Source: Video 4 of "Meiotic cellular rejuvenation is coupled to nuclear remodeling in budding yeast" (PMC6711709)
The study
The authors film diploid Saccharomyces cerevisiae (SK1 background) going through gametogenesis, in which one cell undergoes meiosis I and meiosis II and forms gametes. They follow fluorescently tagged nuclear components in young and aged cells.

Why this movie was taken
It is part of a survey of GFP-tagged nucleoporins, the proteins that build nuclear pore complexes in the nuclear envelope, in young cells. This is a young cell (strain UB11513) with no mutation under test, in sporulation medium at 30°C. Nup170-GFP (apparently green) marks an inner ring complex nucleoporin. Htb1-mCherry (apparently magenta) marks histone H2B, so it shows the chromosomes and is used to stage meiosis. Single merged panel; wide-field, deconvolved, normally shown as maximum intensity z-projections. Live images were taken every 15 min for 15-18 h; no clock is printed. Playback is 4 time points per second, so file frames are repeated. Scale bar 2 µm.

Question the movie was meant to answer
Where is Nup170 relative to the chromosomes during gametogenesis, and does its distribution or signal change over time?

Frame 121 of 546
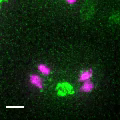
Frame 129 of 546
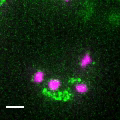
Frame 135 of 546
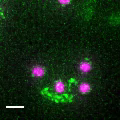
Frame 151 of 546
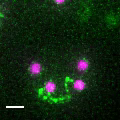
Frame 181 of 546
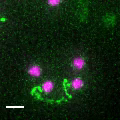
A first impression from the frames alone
Gamete nuclei gain a faint Nup170 rim hours before the excluded pores are destroyed. Seen: the Htb1 lobes have almost no Nup170 edge at frames 99-105. Specks appear by about frame 121. A broken lining is visible from about frames 129-135 and is still there at frame 301, when the bright network vanishes. Established: Nup170 is an inner ring nucleoporin, so a rim suggests pore scaffold in the gamete envelope. Inference: gametes either begin pore assembly well before vacuolar lysis, or keep a few inherited pores that become visible as the nuclei round up. Gamete rims therefore do not need breakdown of the old pores, which argues against recycling of freed subunits as their first source. Signal is close to background, and compaction alone could concentrate it.

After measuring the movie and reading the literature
Spore nuclei regain pore proteins before old-pore destruction
In the one yeast cell filmed, faint patchy Nup170 signal reappears at all four new nuclei about an hour after the second meiotic division starts and hours before the discarded old pores vanish, a return that the source paper already states and shows.

Two limits come first. No untagged control or raw z-stack is available, and a direct test for a ring is mixed: green at the nuclear edge exceeds green inside in only 59 of 89 nucleus-time points, and one of the four nuclei is at chance.

With that said, the signal is real enough to see. When a budding yeast cell makes gametes, most core pore protein stays outside the four new nuclei and is later destroyed. In this one cell, the edges of the nuclei hardly differ from dummy cytoplasmic rings at anaphase II (0 of 8 measurements above the dummies' 95th percentile on the mean, 2 of 8 on bright pixels). From frame 128 to 293, 78 of 92 exceed it on the mean and 62 of 92 on bright pixels, with all four nuclei contributing. By the timing in Figure 3B this starts about 45 to 60 minutes after anaphase II onset, and the bright network vanishes at 405 minutes.

Leak from the histone channel probably adds to the mean, since green is flat across the small nuclei. It explains the specks less well. They gather at the histone edge, also on the two nuclei far from the network, and at frame 113 there are a third as many bright pixels at similar histone brightness. Light from the network also contributes: the two nuclei beside it score higher. Other movies do not give a clean repeat. Video 12 lacks a nuclear marker and a vacuole ring lies near one patch; Video 5 was judged by eye. Stronger support comes from the paper's own single-channel panels, where Pom34, Nup49, Nup57, Nup84 and Nup159 make plain rings while the excluded mass remains; Ndc1 is uncertain.

The reader's reasoning is partly right. A rim that precedes loss of the network by about six hours cannot draw its first protein from lysis. Whether the protein is new, inherited or returned, and whether it forms complete pores, is untested.

The finding is already in the source paper, which says that some nucleoporins re-appeared around gamete nuclei 'either by de novo synthesis or return of the pre-existing pool', before the remaining outside signal disappeared. Figure 3B shows it in this very cell. A later paper counts less than half of Pom34 on nascent nuclei as the normal pattern. All that is left is a rough onset time from one cell. Tag-switching of old and new Nup170 would answer the open question.

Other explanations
1. Htb1 bleed-through or autofluorescence. For: mean Htb1 and green rise together from anaphase II; mean green is flat across the nucleus; edge > inside in only 59/89 and at chance in one nucleus; dummy rings contain no Htb1, so they do not test this. Against: specks sit where Htb1 falls; bright pixels are a third as many at frame 113 with similar Htb1; published grey panels of brighter nups show open rings. About 8% as the whole explanation, but likely part of the mean.
2. Out-of-focus light from the network. For: the two nuclei beside it score higher (45/46 v 33/46 on the mean; 40/46 v 22/46 on bright pixels). Against: far nuclei still exceed dummies, and signal stays after network loss. About 4% as the whole explanation.
If real, three sources, none tested here; shares are judgement:
3. A few inherited pores seen better after nuclei round up (about 25%). For: 2/8 nuclei at anaphase II pass the bright-pixel cut.
4. Return of pre-existing protein before lysis (about 30%).
5. New synthesis and assembly (about 45%).

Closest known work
PMC6711709 (source, opened, figures and text passages): same cell, same order of events, same two sources. Left over: only a rough onset time and a per-nucleus count from one cell.
PMC9754704 (opened, passages): core nups largely sequestered; RITE shows the same basket pool returns; mentions possible 'insertion of newly synthesized NPCs in gametes'. No old/new test of core nups in the passages read.
PMC7529410 (opened, passages): wild type is defined as less than 50% of Pom34-GFP on nascent nuclei, so a minor share there is already accepted; no timing against lysis in the passages read.

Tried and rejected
Coarse bands and a crashed script were replaced by dummy rings (24), distance profiles (32) and per-nucleus counts (37). Edge v inside was run and does not give a clean ring (59/89). Growth before lysis is not claimed: one measure rises, the other does not. Video 12 was first taken as a clean bleed-through control; withdrawn because Vph1-mCherry rings lie close to at least one green patch and nuclei are unmarked. Video 14 rejected as a control. Six literature searches gave no paper on the origin of core nups in yeast gametes; this does not show none exists.

